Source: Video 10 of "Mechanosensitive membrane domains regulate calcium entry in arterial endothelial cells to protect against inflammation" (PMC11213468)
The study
The authors grow human aortic endothelial cells (HAECs) as monolayers in flow chambers, expose them to controlled laminar flow, and study how flow relates to cell shape, membrane organisation, calcium signalling and inflammation.

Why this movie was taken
It tests how calcium signalling relates to applied shear stress. The view is one panel centred on a HAEC expressing the calcium reporter GCaMP (brighter when free intracellular calcium rises), shown in a gold false-colour lookup table. The cells had been under flow for 48 h beforehand. The recording is stated as 90 min: 30 min of laminar flow (20 dynes/cm2), 30 min static (0 dynes/cm2), then 30 min of flow again (20 dynes/cm2). A label above the image gives a flow condition and a clock is printed below; it reads about 1 h 32 min at the end. The methods give one image every 3 s for calcium imaging. No scale bar or flow direction is marked in the frames checked.

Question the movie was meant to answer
Does calcium signal in the cell depend on the flow condition, and if so, how and where in the cell?

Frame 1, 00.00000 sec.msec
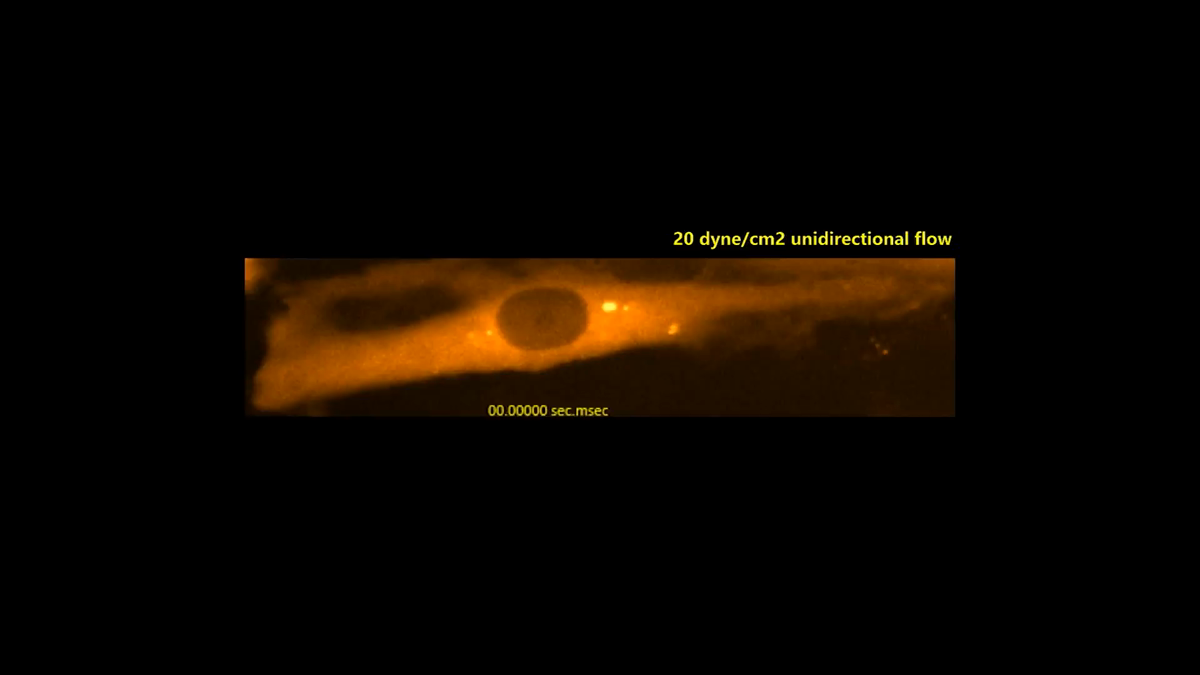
This aortic endothelial cell belongs to a monolayer that senses the drag of flow and turns it into calcium signals. In other endothelial work, shear opens calcium entry routes such as Piezo1, TRPV4 and ATP-gated P2X4, and can trigger IP3-driven release from the endoplasmic reticulum. Pumps then return calcium to the store or out of the cell, so signals can be brief and local. They feed into nitric oxide production and control of the cytoskeleton and junctions. Removing and then restoring flow will test whether this cell's signalling needs ongoing shear, and where it arises.

Now, at 20 dynes/cm2 after 48 h of flow, the cell is long and narrow, tapering beyond the nucleus, as expected of flow-adapted endothelium. GCaMP fills the cytoplasm fairly evenly, with no sharply bounded calcium rise at either end. The nucleus is dark, probably because the reporter is largely excluded, so it says little about nuclear calcium. The cytoplasm is brightest around the nucleus, where the cell is likely thickest. Compact bright spots beside the nucleus are probably reporter aggregates or lysosomes; calcium microdomains would have to flicker. One frame cannot separate resting calcium from reporter amount, so changes over time must decide.

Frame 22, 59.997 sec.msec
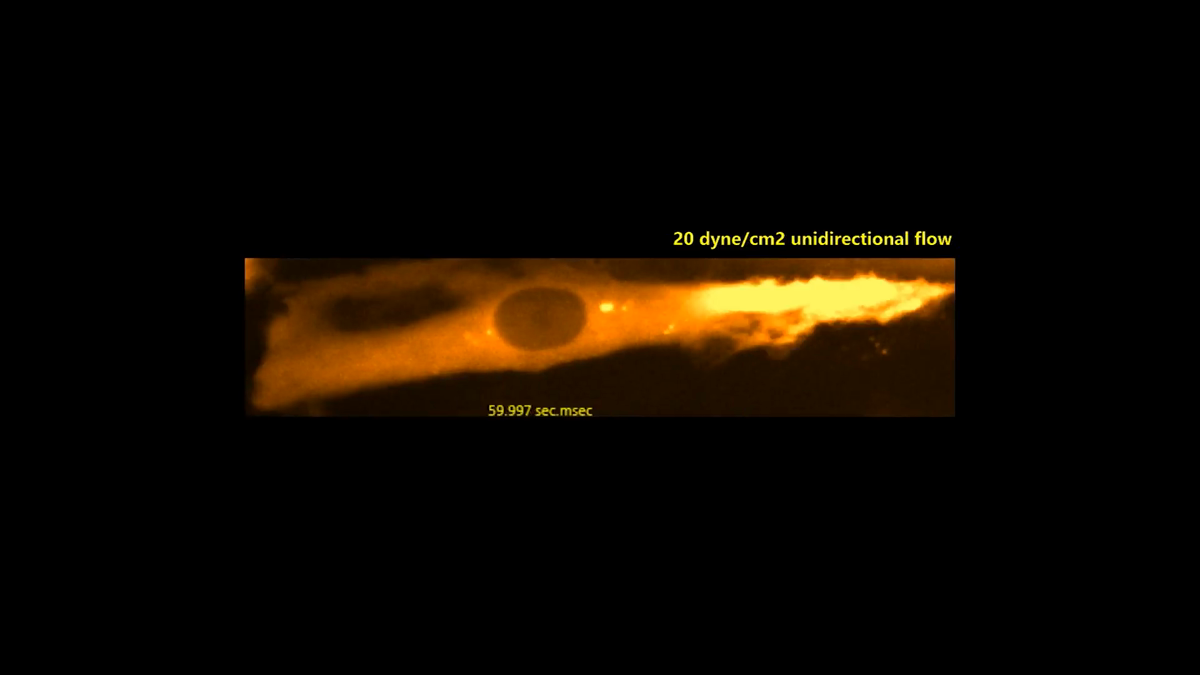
The cell fires a strong calcium signal confined to one tapered end, while flow stays at 20 dynes/cm2. At 30 s that end was still at its dim baseline; by 60 s GCaMP saturates the display there, fading to near-resting levels before the nucleus, while the opposite end barely changes. Because dim, thin cytoplasm brightened so much without comparable change of shape, free calcium rose, rather than reporter amount. No change in shear triggered it, so ongoing flow or spontaneous activity is enough.

Calcium probably enters through channels clustered at this end, perhaps amplified by local store release, while buffers and pumps limit its spread. An early snapshot of a wave about to cross the cell would look similar, and images 30 s apart cannot show onset or travel. This is probably the downstream end: in the study's companion recording of an aligned cell laid out the same way, the outlined downstream end is on this side and is also where GCaMP flickers. The perinuclear spots persist, with only slight shifts, favouring aggregates or vesicles over calcium microdomains.

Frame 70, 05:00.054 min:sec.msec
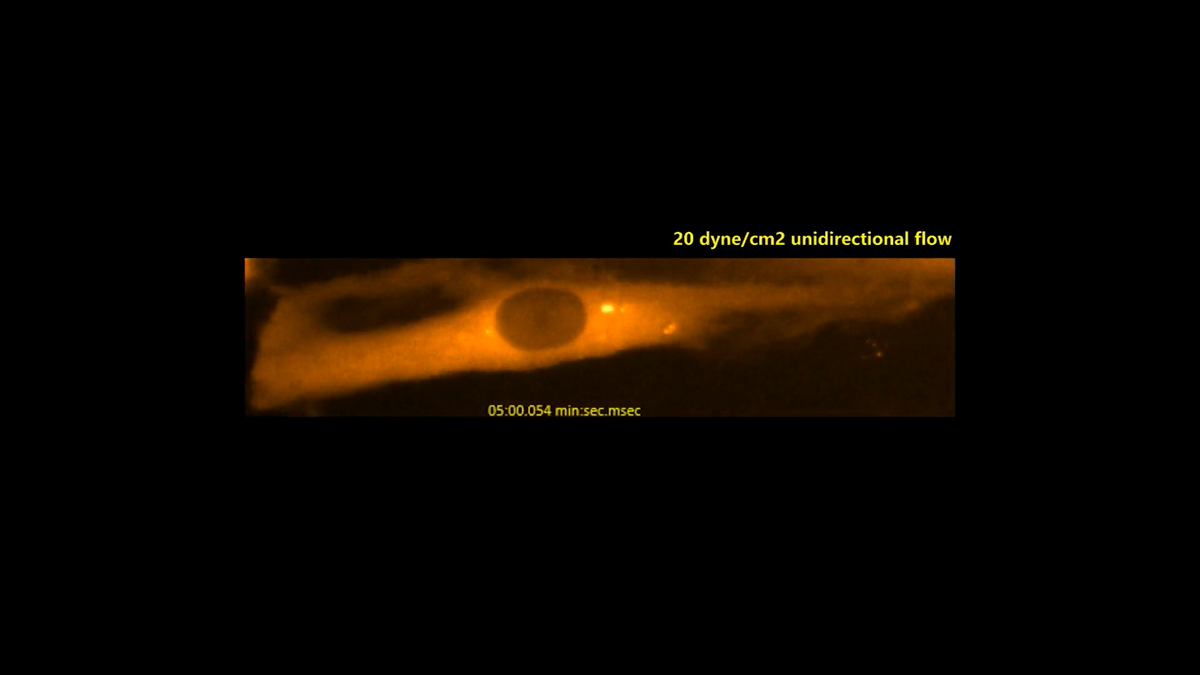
The cell has ended its calcium burst and gone back to rest, although shear is still 20 dynes/cm2. GCaMP in the tapered end is already dim by 1:30, so recovery took no more than about half a minute. A small rise, about 15% above rest, follows at 2:00 in the part of the arm nearest the nucleus only and is gone by 2:30; the arm is then quiet through 5:00. The end keeps its shape and its faint resting signal, so calcium was cleared rather than reporter or cytoplasm lost.

The entry channels probably closed or inactivated while SERCA pumped calcium into the endoplasmic reticulum and plasma-membrane pumps or exchangers expelled it. Constant flow therefore does not hold calcium high here. It may instead favour intermittent bursts separated by quiet periods, though one event cannot show that flow caused it.

The broad end shows no later rise, which favours a local signal, but a fast wave could have crossed and faded between images. The perinuclear spots stay bright after calcium recovers, again suggesting aggregates or vesicles.

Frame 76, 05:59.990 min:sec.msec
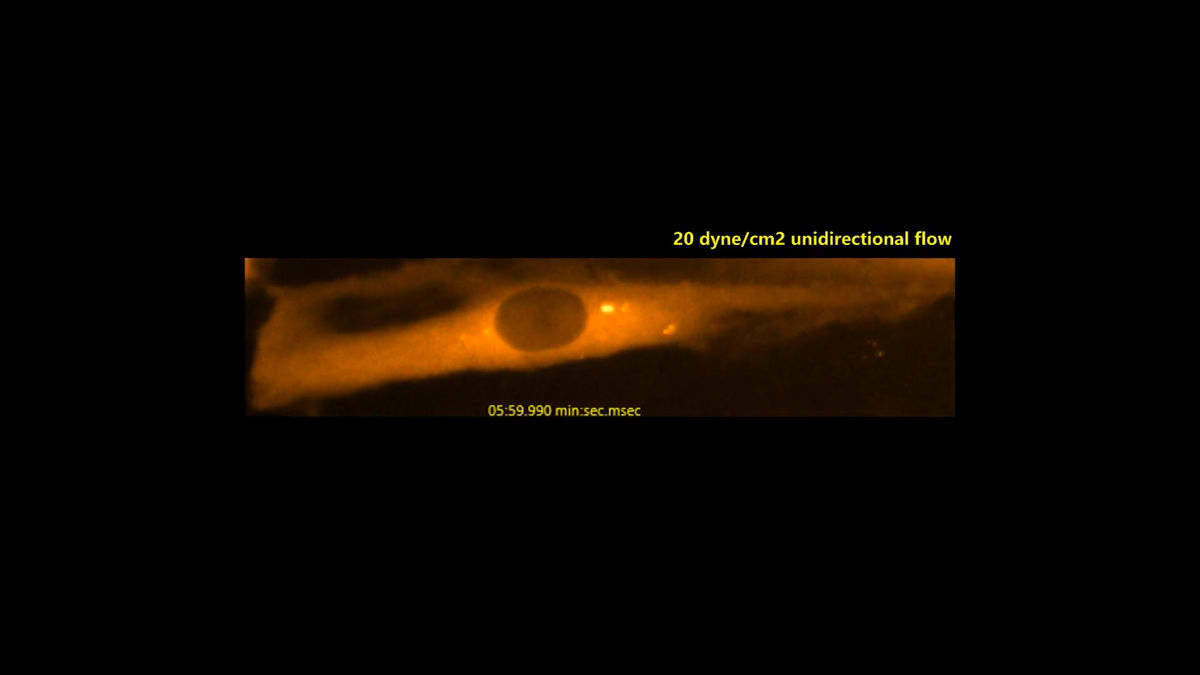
The cell fires a second calcium burst from the same tapered arm and clears it, all under unchanged 20 dynes/cm2 flow. GCaMP there is at baseline at 5:00, near saturation around 5:30 and back at baseline by 5:59, so the whole rise and fall took less than a minute. This burst fills only the outer half of the arm, toward the tip. The inner half, which took part in the first burst, stays almost at rest, as do the cytoplasm around the nucleus and the opposite end.

A repeat in the same arm suggests a standing excitable region rather than a chance event, although its active part varies from burst to burst. Mechanosensitive or ATP-gated channels are probably concentrated there, perhaps coupled to nearby ER stores, with calcium feedback ending each burst. Rises that reach only the outer half make a wave crossing the whole cell less likely, although faster sampling is needed to exclude it. The bursts were seen about 4.5 min apart, but brief ones could fall between images, so the true rhythm is unknown. Their dependence on flow still awaits the static period.

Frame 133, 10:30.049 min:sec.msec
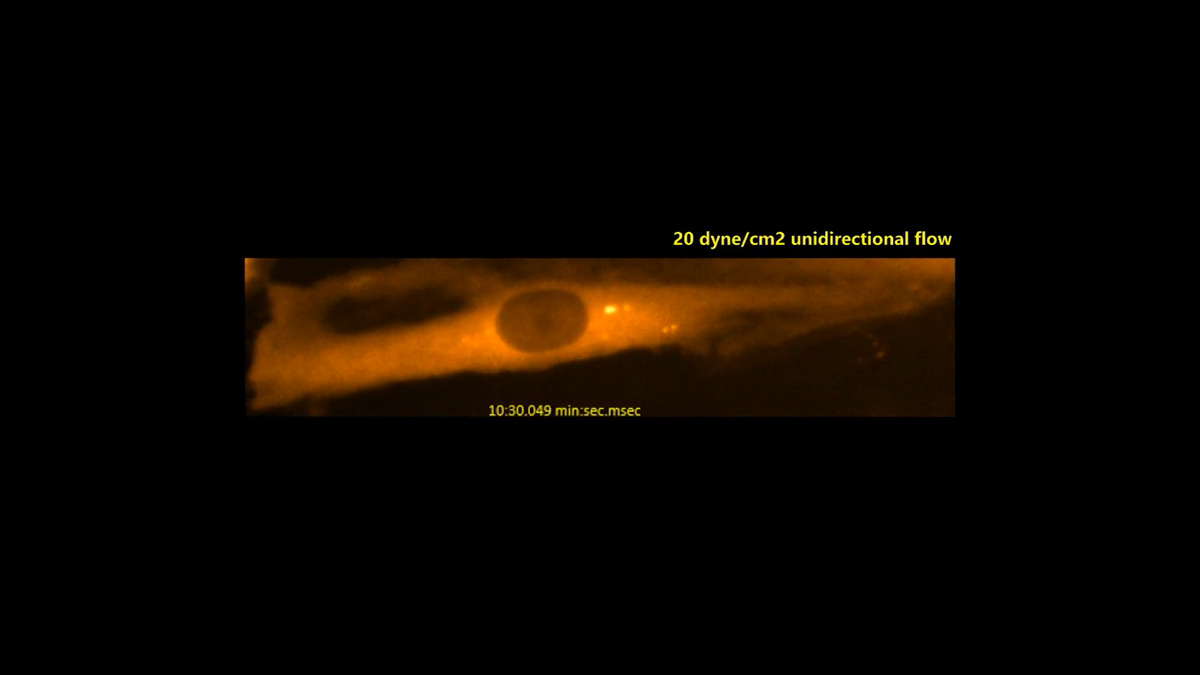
The cell stays mostly quiet between bursts, although shear remains at 20 dynes/cm2. GCaMP in the tapered arm sits near its resting level in every image through 10:30, except around 9:00, when the outer part of the arm that fired at 5:30 brightens by about a fifth and is back down by 9:30. That is probably a small local calcium release or one edge of a full burst, and a short burst could still fall between images 30 s apart. Five minutes without a strong burst means that the 4.5-min spacing is not an exact period; two bursts are too few to tell a loose rhythm from irregular firing. Channel recovery or store refilling may set the wait.

The arm also remodels slowly. Its free margin becomes smoother, and a dark streak within it grows more distinct, probably where cytoplasm has thinned. This takes minutes, far slower than the bursts, so it reflects shape rather than calcium. The perinuclear spots shift and regroup slightly, which favours mobile vesicles over fixed aggregates.

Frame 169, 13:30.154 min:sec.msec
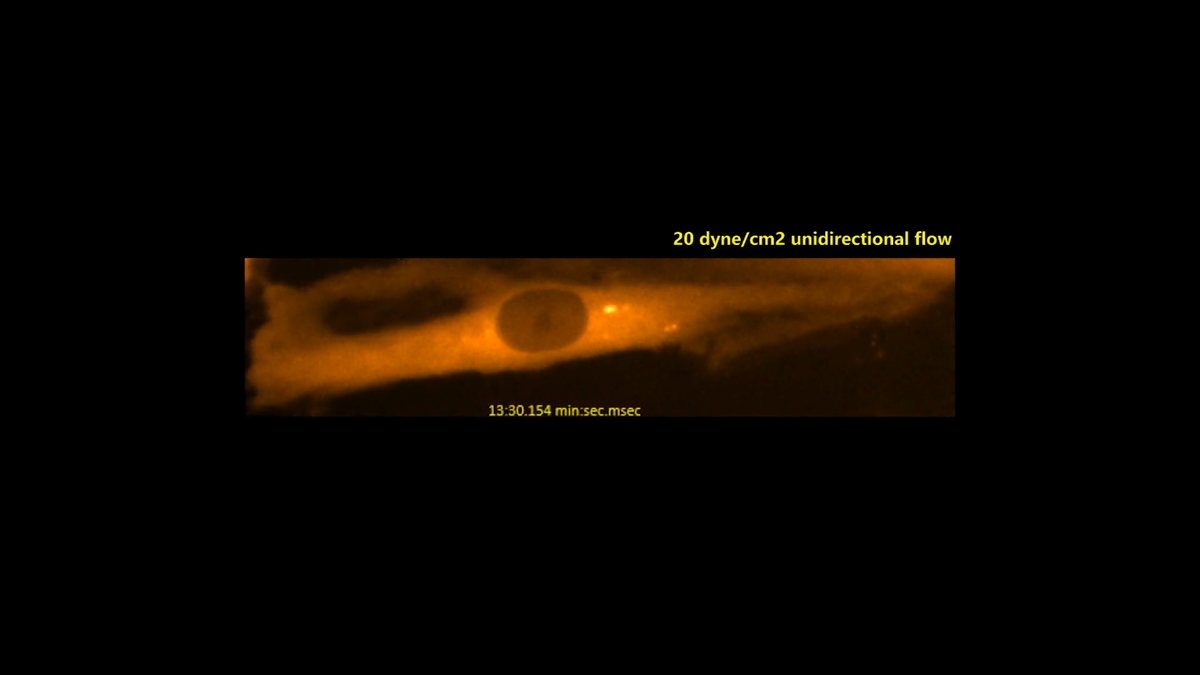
The cell fires a third strong burst from the same tapered arm, again with shear unchanged at 20 dynes/cm2. GCaMP there is at rest at 10:30, near saturation around 11:00 and back at rest by 11:30, then stays low in each image through 13:30. This time calcium rises in the inner half of the arm: it peaks close to the cell body, spills into the cytoplasm on the arm side of the nucleus, and fades along the arm until the tip is at rest. The broad end also stays at rest. The second burst had the opposite pattern, filling the outer half and sparing the inner half. The arm therefore probably holds more than one patch of channels or release sites that can start a burst, although a single image may catch a spreading signal at different moments.

The dark streak stays dim while cytoplasm on both sides brightens, supporting a thin region or gap with little reporter.

The large bursts seen so far are roughly 4.5 and 5.5 min apart, so a loose rhythm of about 5 min is possible, perhaps set by store refilling or channel recovery. Bursts missed between images could change that estimate.

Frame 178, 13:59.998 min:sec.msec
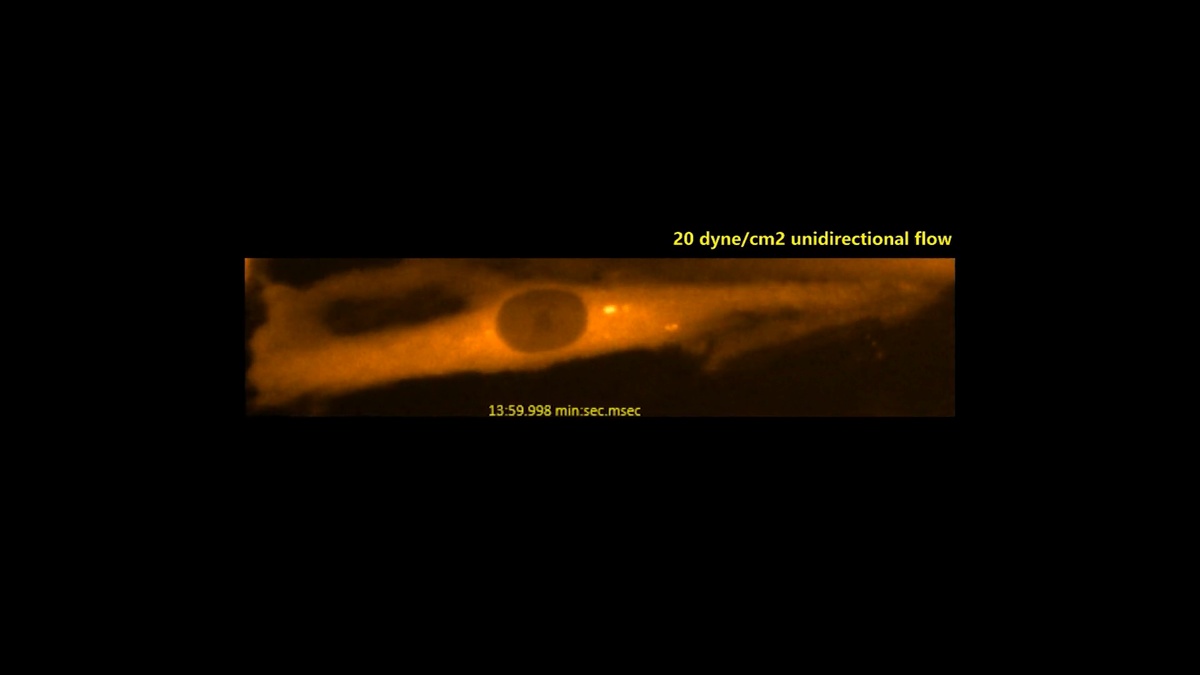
The cell raises calcium slightly in the same tapered arm, with shear still at 20 dynes/cm2. GCaMP there is at rest at 13:30 and modestly brighter by 13:59, mostly in the strand on the far side of the dark streak from the free margin. The rise is far short of the earlier bursts. The cytoplasm around the nucleus and at the opposite end does not brighten with it, and the arm keeps its outline, so a local calcium rise is more likely than a change in illumination or shape.

This resembles the weak rise near 9:00, about 2 min before the third burst. A few channels or store-release sites may be opening without recruiting the rest, perhaps because the stores or channels have only partly recovered. It could equally be the start or the fading tail of a full burst that peaked between views; the next views should show whether it grows or decays. Either way, the arm remains the calcium-active site under steady flow.

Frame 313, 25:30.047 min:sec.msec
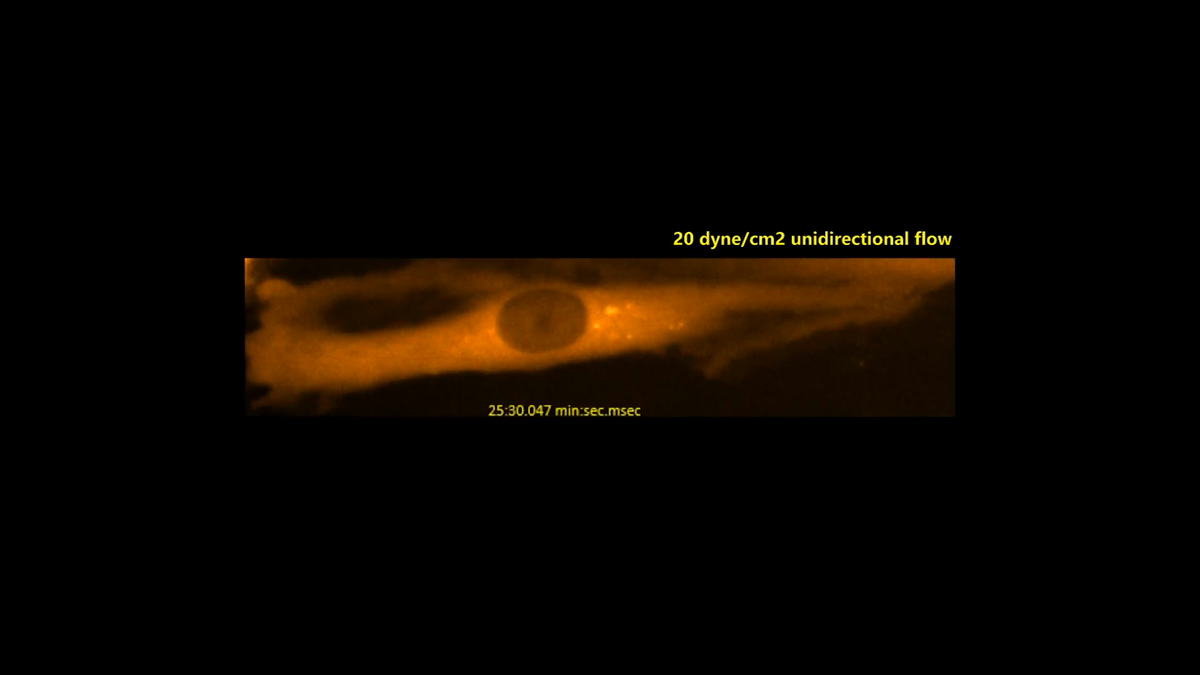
The cell remodels its broad end, opposite the calcium-active arm, while shear stays at 20 dynes/cm2. Between about 14:00 and 20:00 its margin pushes outward and the notches between its lobes fill in. The margin then largely holds, while one lobe rounds up and stands out more. Actin-driven protrusion is probably extending this edge. GCaMP does not flare there, so no large calcium rise visibly accompanies the growth, though the image border cuts off part of the edge.

The weak rise in the tapered arm is gone by 14:30, and no image from then to 25:30 catches another clear one, only changes of about 5% near 17:30 and 18:30. At one image every 30 s, this is a real slowing compared with the first 14 min, or a run of bursts too short to be caught. Steady flow therefore does not guarantee regular firing, and the 5-min rhythm is not sustained.

More bright spots gather beside the nucleus by 25:30, probably vesicles or lysosomes collecting reporter, since earlier spots persist for minutes. A small dark patch also grows in the neighbouring cytoplasm along the border near the nucleus from about 19:00, perhaps local thinning or separation between the cells.

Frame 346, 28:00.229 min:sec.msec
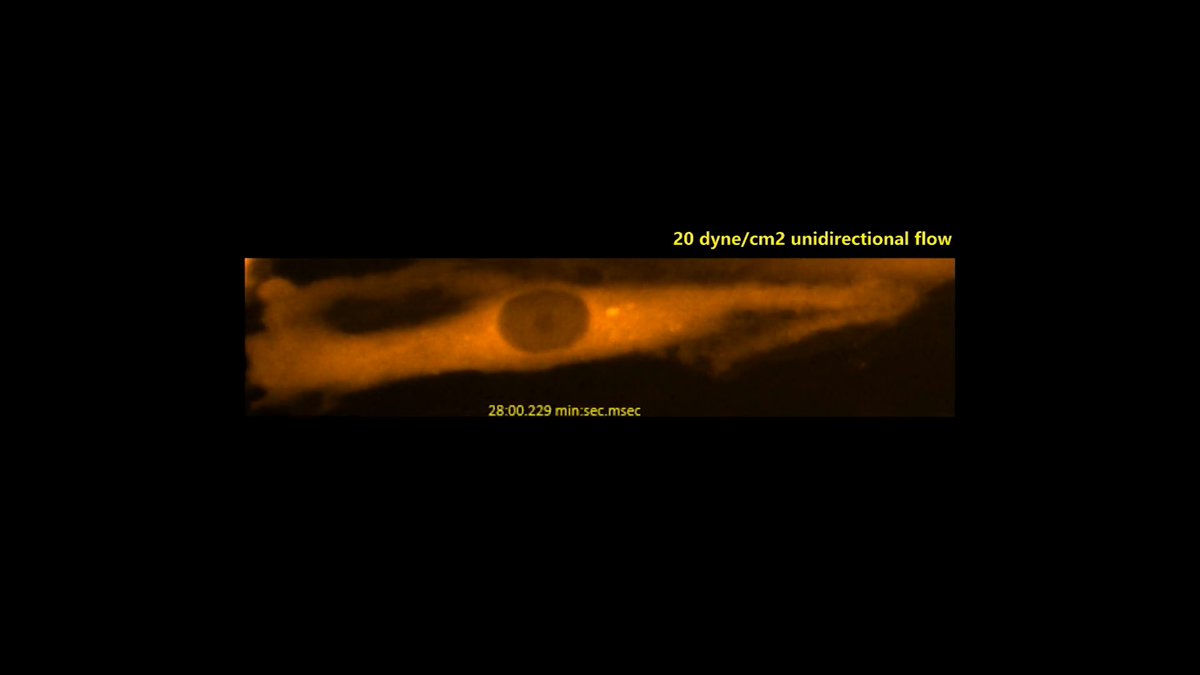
The cell raises calcium again in the same tapered arm, still under 20 dynes/cm2, so this region stays excitable late in the first flow period. A small rise comes first: at 26:00 the part of the arm next to the cell body brightens by about 13%, and it is back at rest by 26:30. At 28:00 GCaMP is then clearly brighter along most of the arm, by about half at its peak. This exceeds the weak rises near 9:00 and 13:59 but falls short of the earlier near-saturating bursts; it may be a smaller release, or a full burst caught while rising or falling.

Calcium rises in the strands on both sides of the dark streak and out to the tip, whose edge now stands out from the unchanged neighbouring cell. That argues against an illumination change or a wave shared with that neighbour. The broad end stays at rest, so entry or store release probably remains local to the arm.

Some small perinuclear spots fade before this rise, probably vesicles moving or leaving focus, so the gathering noted at 25:30 was not sustained.

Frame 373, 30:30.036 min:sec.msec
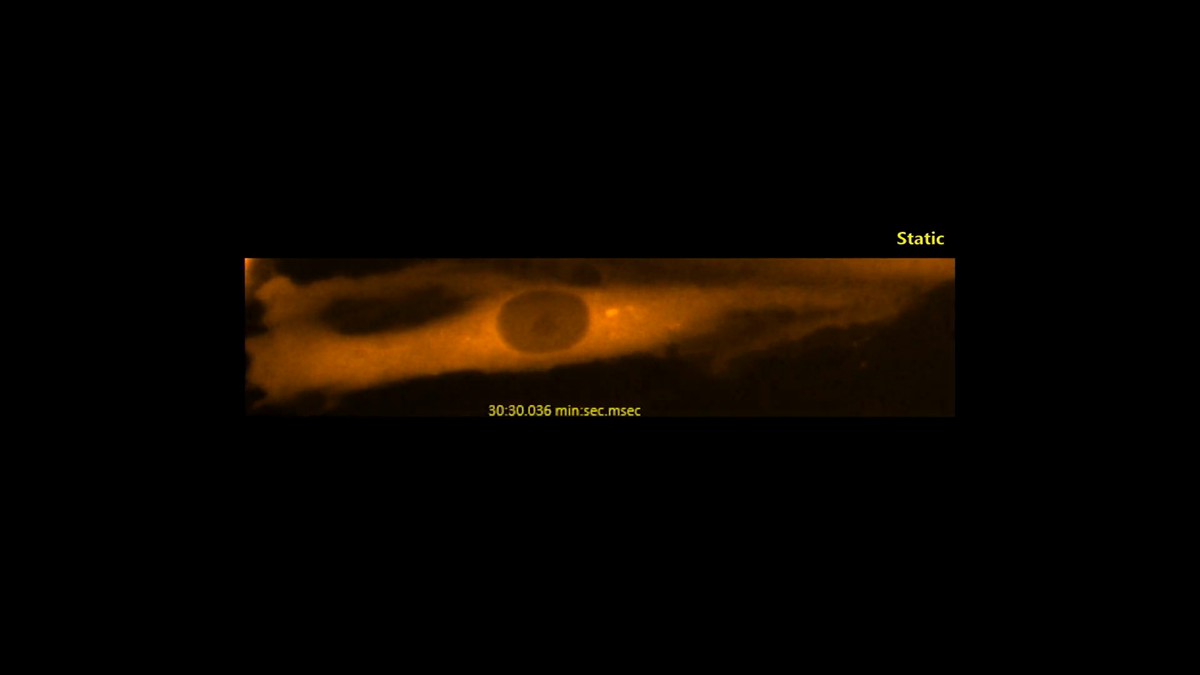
The cell has just lost its shear, and the first static images show no immediate calcium response. GCaMP in the tapered arm returned to rest by 28:30, while flow was still on, so this fourth clear burst also lasted under a minute. The arm then stays quiet through 29:30 under flow, and again at 30:00 and 30:30 after the change to static. Pumps and channel closure therefore ended the rise before flow stopped, and the present quiet cannot yet be credited to the loss of shear. Under flow the arm has already gone about 11.5 min without a clear rise, so only a much longer silence would be strong evidence.

Resting GCaMP around the nucleus and in the broad end hardly changes, so baseline calcium probably does not depend on shear over this first minute, though a brief flow-stop transient could fall between images. The cell keeps its elongated form, as expected, since cytoskeletal remodelling is slower, and its nucleus is still where it lay throughout the flow period. The dark patch along the border near the nucleus is still present, so it formed under flow and is not an effect of stopping it.

